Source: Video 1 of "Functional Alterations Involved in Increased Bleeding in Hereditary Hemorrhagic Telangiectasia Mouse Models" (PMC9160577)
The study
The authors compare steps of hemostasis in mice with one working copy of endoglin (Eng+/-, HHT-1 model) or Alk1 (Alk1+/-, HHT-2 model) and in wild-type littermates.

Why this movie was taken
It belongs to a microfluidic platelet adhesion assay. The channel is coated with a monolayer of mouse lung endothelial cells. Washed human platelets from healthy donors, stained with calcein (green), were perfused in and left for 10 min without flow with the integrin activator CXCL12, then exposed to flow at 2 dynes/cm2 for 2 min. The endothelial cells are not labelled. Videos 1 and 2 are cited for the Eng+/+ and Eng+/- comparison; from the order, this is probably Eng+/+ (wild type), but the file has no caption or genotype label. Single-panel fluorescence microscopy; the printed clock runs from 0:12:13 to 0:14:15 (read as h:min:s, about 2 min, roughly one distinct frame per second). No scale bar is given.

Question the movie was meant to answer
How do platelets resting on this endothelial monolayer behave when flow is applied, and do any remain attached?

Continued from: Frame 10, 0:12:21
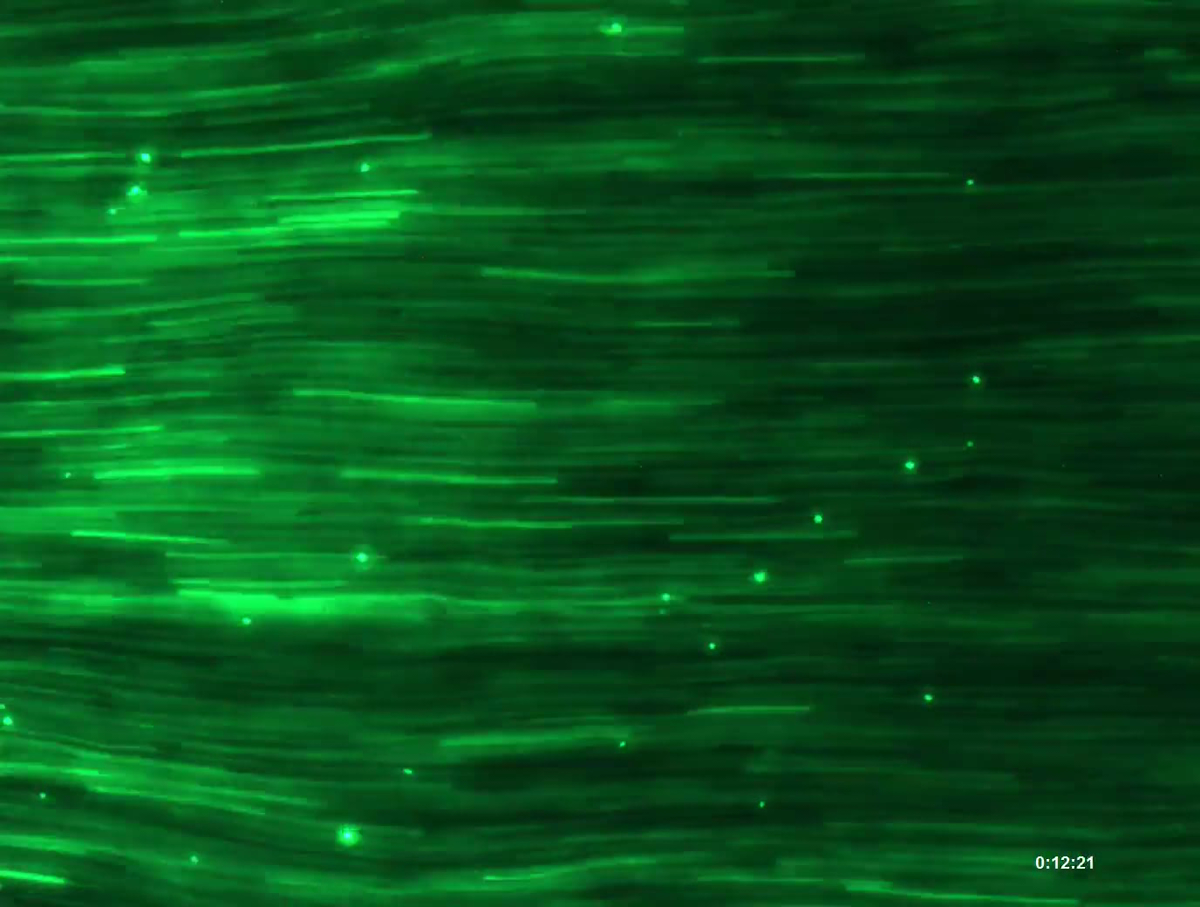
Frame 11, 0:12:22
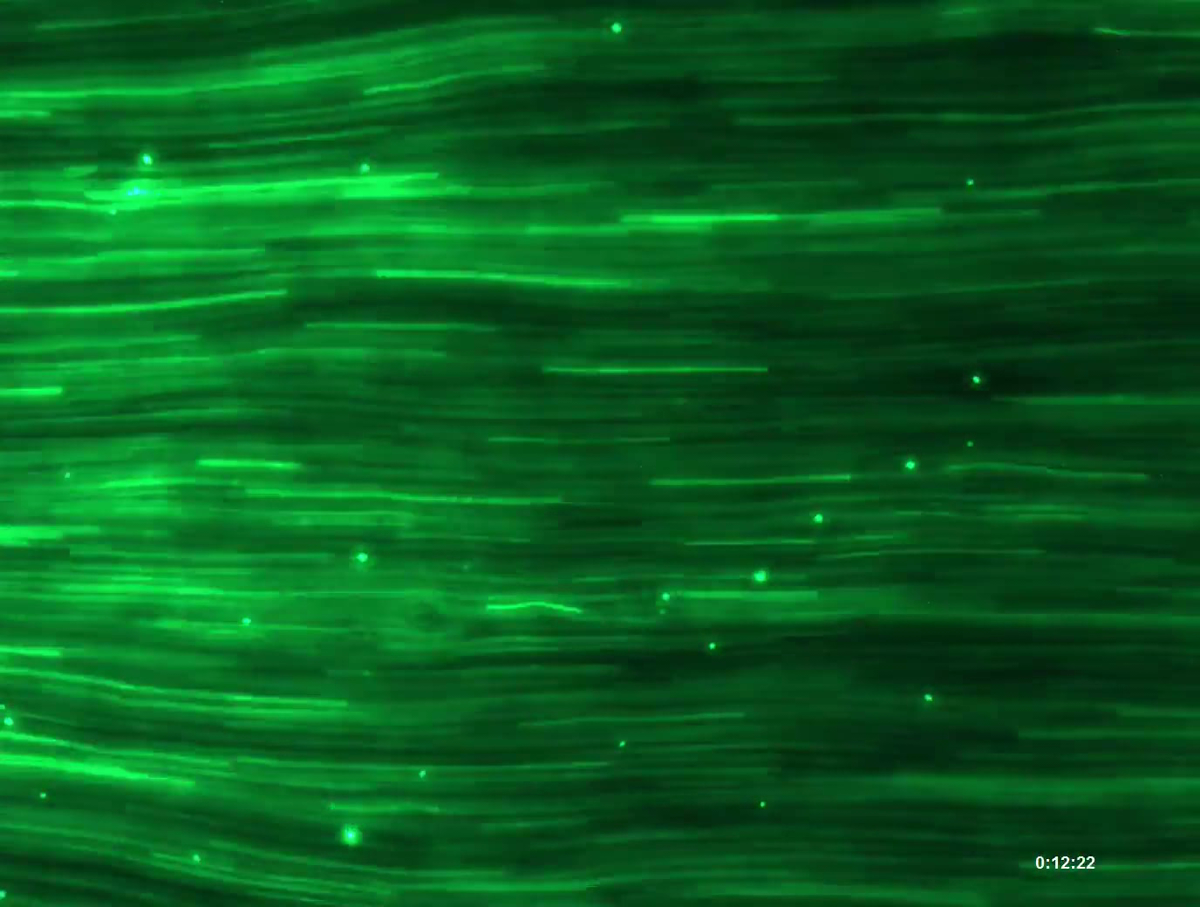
The attached platelets stay on their plateau for a second interval: every sharp point seen a second ago can be matched, with no clear loss or new capture. Since drag keeps acting while fresh platelets stream past, the survivors' contacts are probably held by several bonds each, so single bonds can break and re-form without releasing the cell.

The exception is again the small creeping platelet in the lower left, which has moved about two more diameters downstream and is round again. Free platelets cover many times that distance within one exposure, so something is holding it back. Its repeated downstream steps without recoil now slightly favour slip and rebinding over a single stretching tether.

The small point near the left edge is still in place, as it has been since the first seconds of flow, so it is one of the early survivors. A bright streak, probably a passing aggregate or several platelets, overlies the lower upper-left cluster core without dislodging it.

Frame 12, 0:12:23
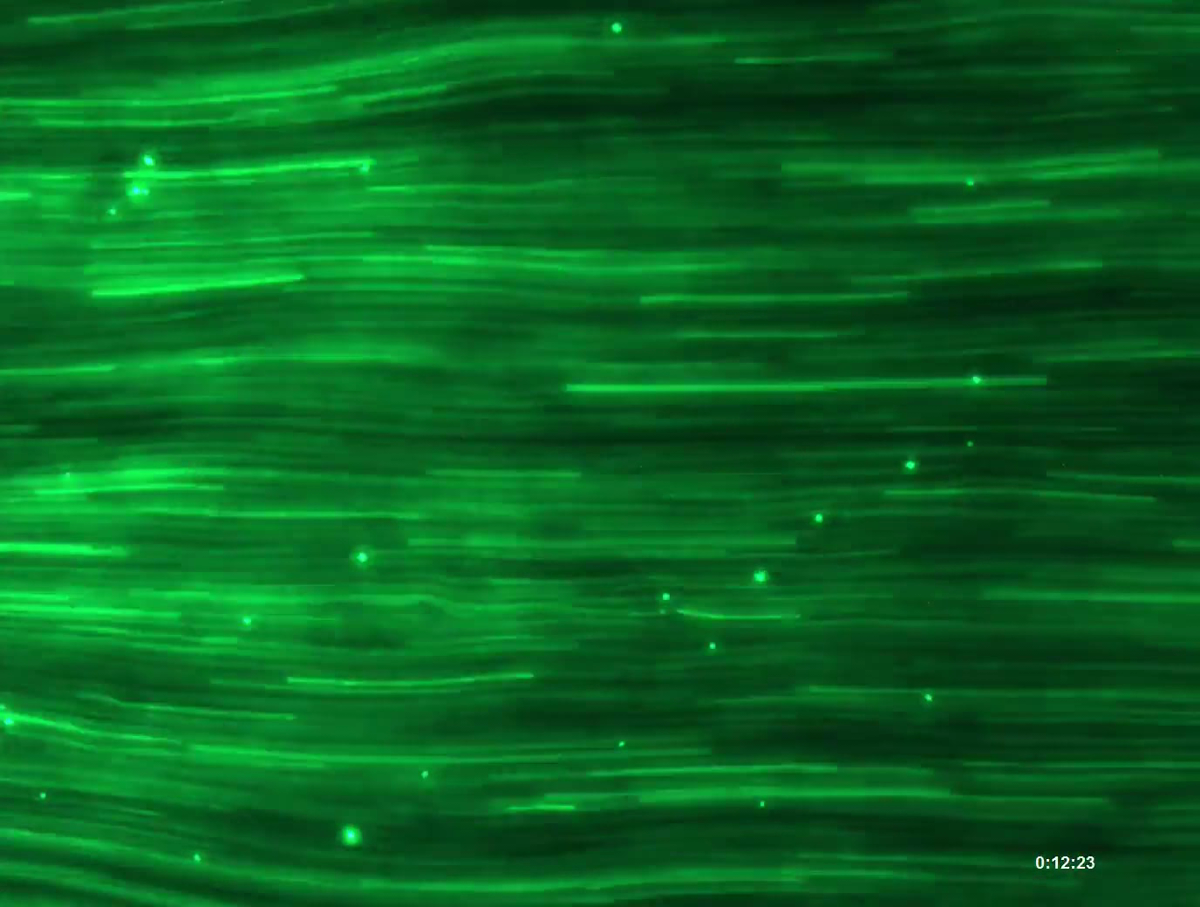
The attached platelets hold their plateau for a third interval: every sharp point from a second ago is still present, with no clear loss or new capture. Their contacts with the endothelium are therefore outlasting steady drag, probably because several bonds share the load.

The creeping platelet in the lower left has almost stopped, since no small platelet there has moved more than about half a diameter. Steps followed by a pause fit slip and rebinding at a stronger site, but a tether reaching full stretch would look similar, so my slight preference for slipping is weakened.

The lower upper-left core stands clear again, neither visibly depleted nor enlarged after the bright streak passed over it. On the right, a long streak now overlies an anchored platelet that stays put. The passing material may travel above these platelets without touching them, so failure to bind here says little about how sticky their surfaces are.

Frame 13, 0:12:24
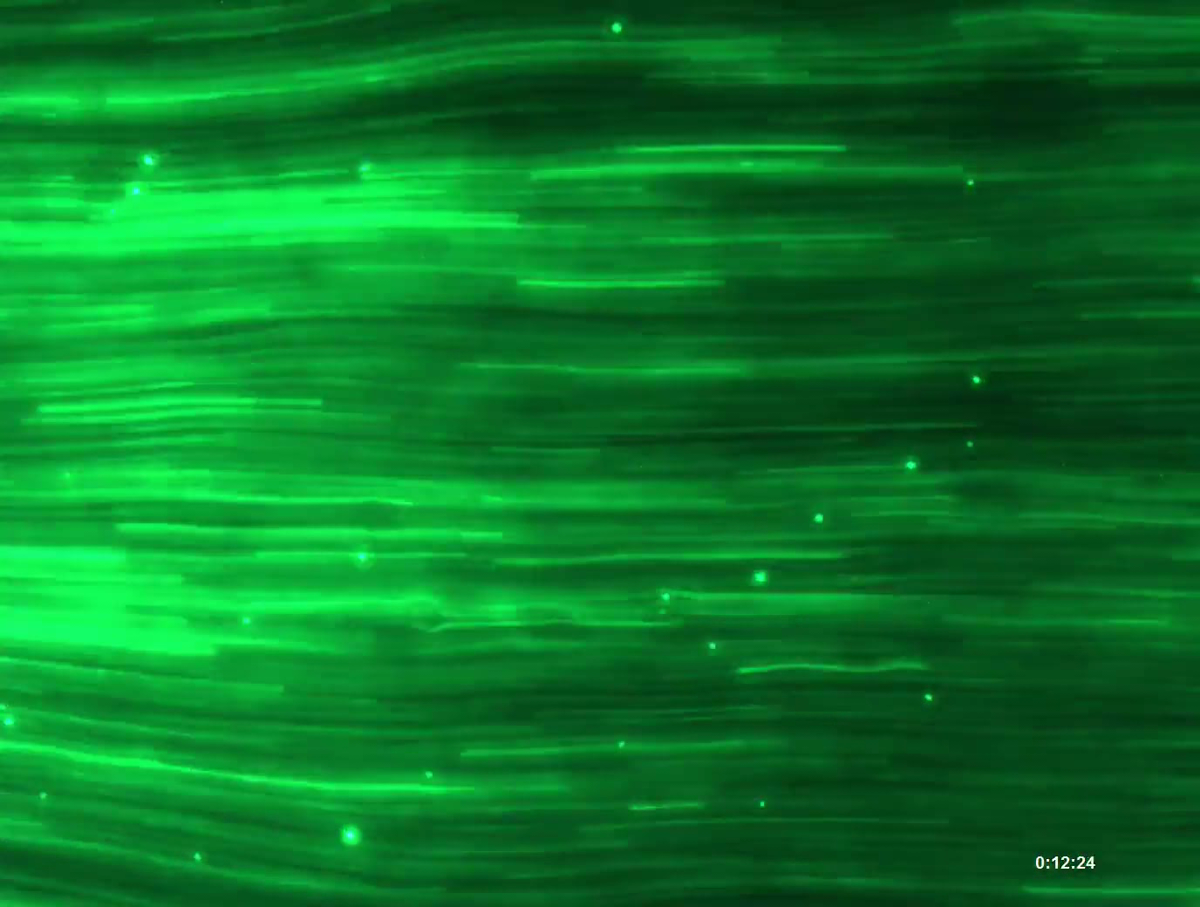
A denser pulse of platelets is arriving from upstream, while the contacts on the endothelium still hold. Broad, bright calcein bands now cover parts of the upstream side, too wide for single platelets, so they are probably loose aggregates or crowded platelets, perhaps swept off the monolayer further upstream.

Nearly every anchored platelet keeps its place, extending the plateau. The exception to the count is the lowest platelet of the upper-left cluster: its site lies under a bright band, so it may be lost or merely hidden. The core just above it looks smaller, which could mean shedding or the same masking. The creeping platelet has advanced by half a diameter or less, so it remains almost arrested.

Left of centre, streaks bend at the same spot as a second ago. Different platelets deflecting there suggest a fixed, unlabelled obstacle, possibly a raised endothelial cell that locally reshapes flow and shear.

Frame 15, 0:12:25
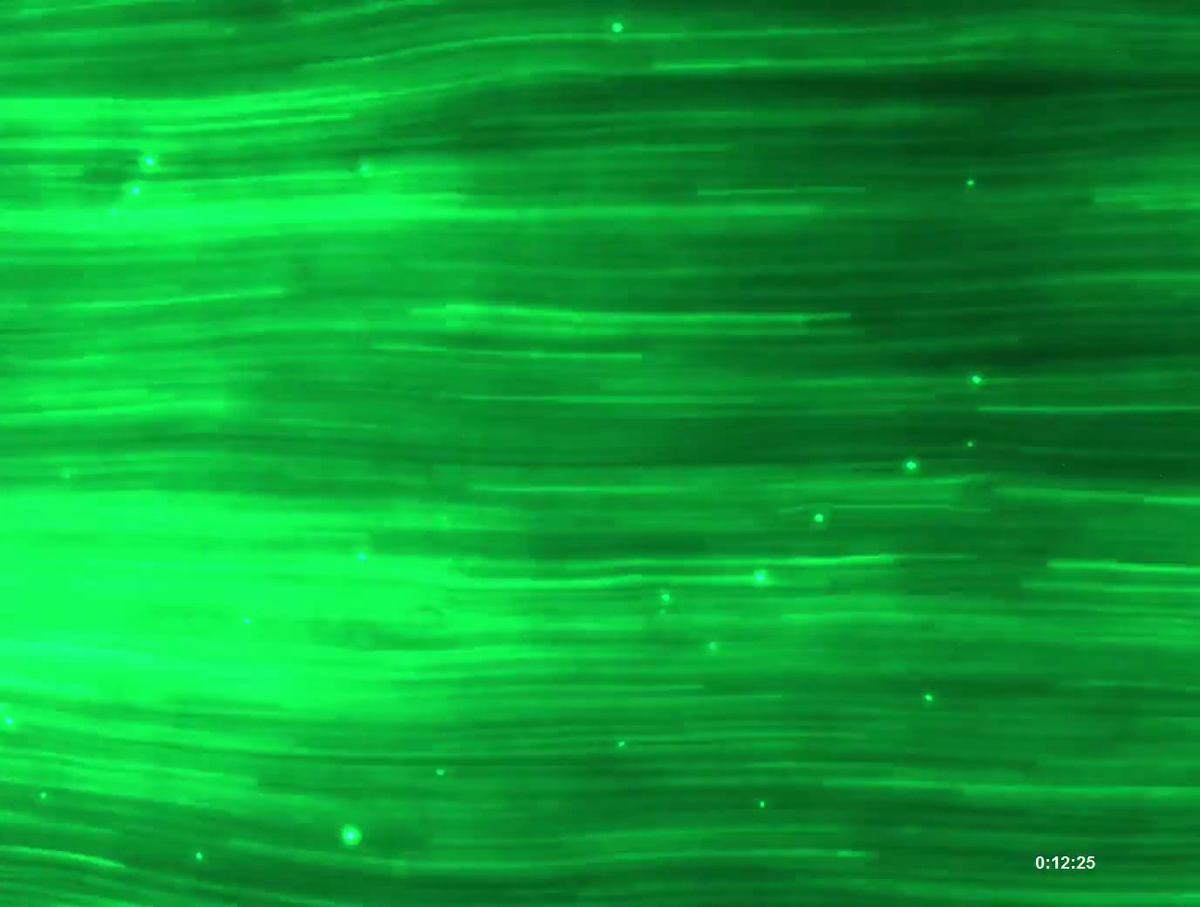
The flow is now carrying a much denser load of platelets over the endothelium, yet the anchored ones keep their grip. Calcein signal has risen sharply on both the upstream and downstream sides, as expected from many platelets passing at several depths. The upstream half looks the more crowded, partly because it is always imaged brighter, as it was before the flow began. The arrivals probably settled near the inlet or on the monolayer upstream during the rest. Every clear anchored platelet can be matched, including the two inside the brightest band, so crowding has not knocked them loose or visibly added neighbours, though new captures there could be masked. The upper-left core that looked smaller is still present; its lowest neighbour remains uncertain.

One small platelet low in the field, left of centre, has stepped one to two diameters downstream and is round again. If it is the earlier creeper, its arrest was temporary.

Where streaks bent before, a small dark gap now interrupts the dense stream, strengthening the idea of a fixed, unlabelled obstacle that platelets pass around.

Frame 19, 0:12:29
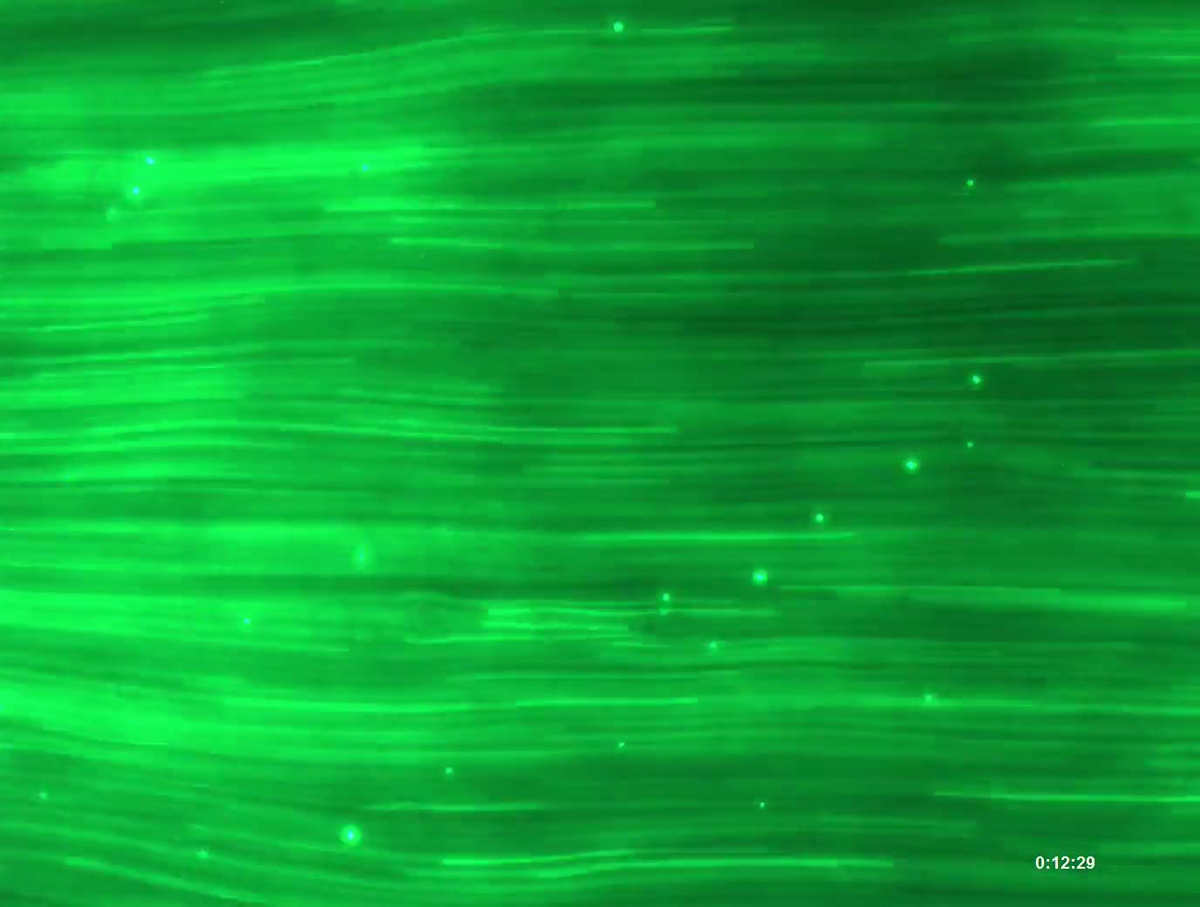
The endothelium has carried its anchored platelets through the densest part of the pulse with only one loss that I can identify. The brighter of two platelets at the left edge showed through even the thickest traffic until 0:12:28 and is gone at 0:12:29. Whether crowding struck it off or its bonds simply gave out cannot be told from one case. Almost every other single platelet, and the bright body at lower left, has kept its place.

The traffic peaked around 0:12:26 to 0:12:27, when calcein signal saturated much of the lower upstream region, and is now easing slightly, with separate streaks visible again. A finite store of settled platelets upstream being washed out would do this. The lowest platelet of the upper-left cluster is visible again at its old site, so it was masked, not lost. Another small platelet near the left edge cannot be made out and may only be hidden.

The creeper low in the field has advanced only about one diameter in four seconds, so its remaining contacts are yielding slowly. One platelet left of centre now has a broader halo, possibly caught neighbours or glow in the crowded stream. No clear new capture followed this crowding.

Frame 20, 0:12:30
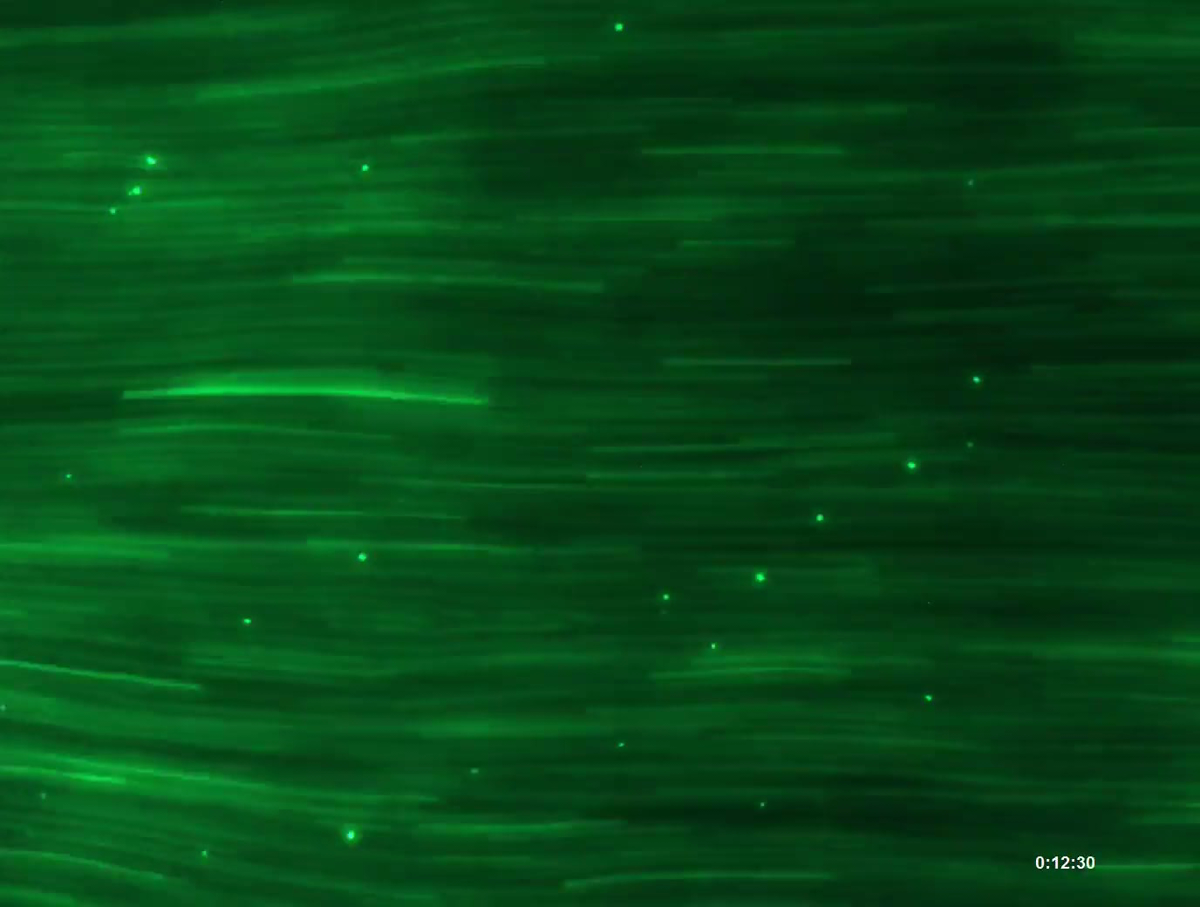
The anchored population is almost exactly as it was a second ago, and every clear platelet from 0:12:29 can be matched, including all three at upper left and the bright body at lower left. Calcein signal drops by more than half within this second, but mostly through an imaging change: the darkest gaps and the brightest streaks fall in the same proportion, and faint anchored platelets that have not moved dim too. The stream of platelets therefore probably remains nearly as dense as before, and this drop does not show that the pulse has passed.

Two small points stand out again near the left edge. The brighter platelet beside one of them, last seen at 0:12:28, does not return, so its loss is confirmed. The platelet with the broad halo is now a compact point, making glow likelier than caught neighbours.

The creeper low in the field has jumped three to four diameters downstream and is round again, a much faster step than in the preceding seconds. This irregular stop-and-go favours bonds breaking and re-forming, though tether extension remains possible.

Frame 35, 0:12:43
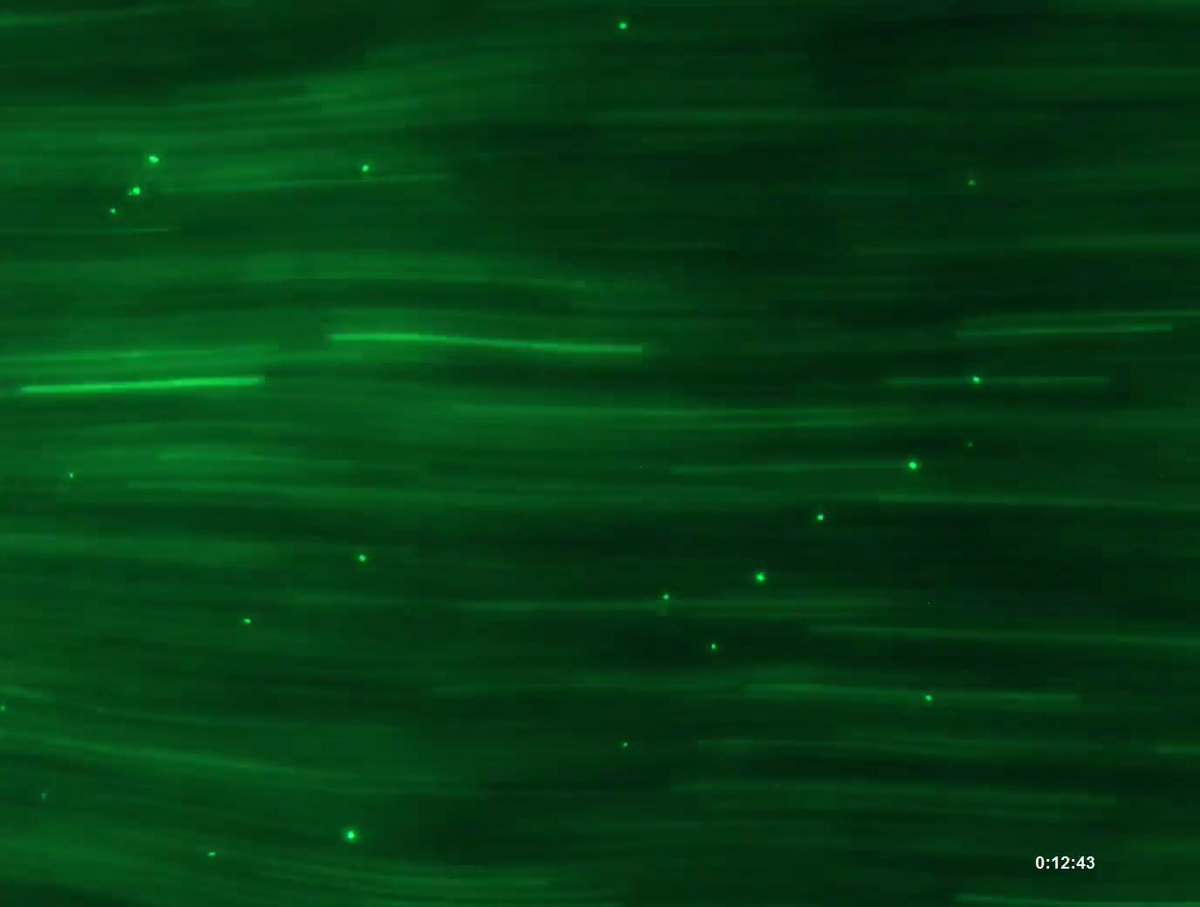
The endothelium is keeping nearly all of its platelets but still losing the weakest, so the plateau is really a slow leak: two of about two dozen have gone in 13 seconds. The creeper low in the field covered about six diameters in the two seconds to 0:12:32, was smeared by motion at 0:12:34 and was then gone. Faster movement before release suggests that its remaining bonds carried more load as others failed, although a drawn-out tether that finally snapped is also possible. A faint platelet lower right of centre held still until 0:12:36, appeared as a smear just downstream at 0:12:37, and was then gone, fitting abrupt failure of its last bonds. This is the one that arrived from the flow at 0:12:18, so its capture lasted about 18 seconds.

Among the survivors, the bright body at lower left and most single platelets have not moved. Several others, including the uppermost platelet of the upper-left cluster, have crept downstream by about one diameter or less without letting go. Platelets and probable aggregates keep streaming past, yet none has visibly joined in this interval, so most survivors probably bonded before or just after flow began.

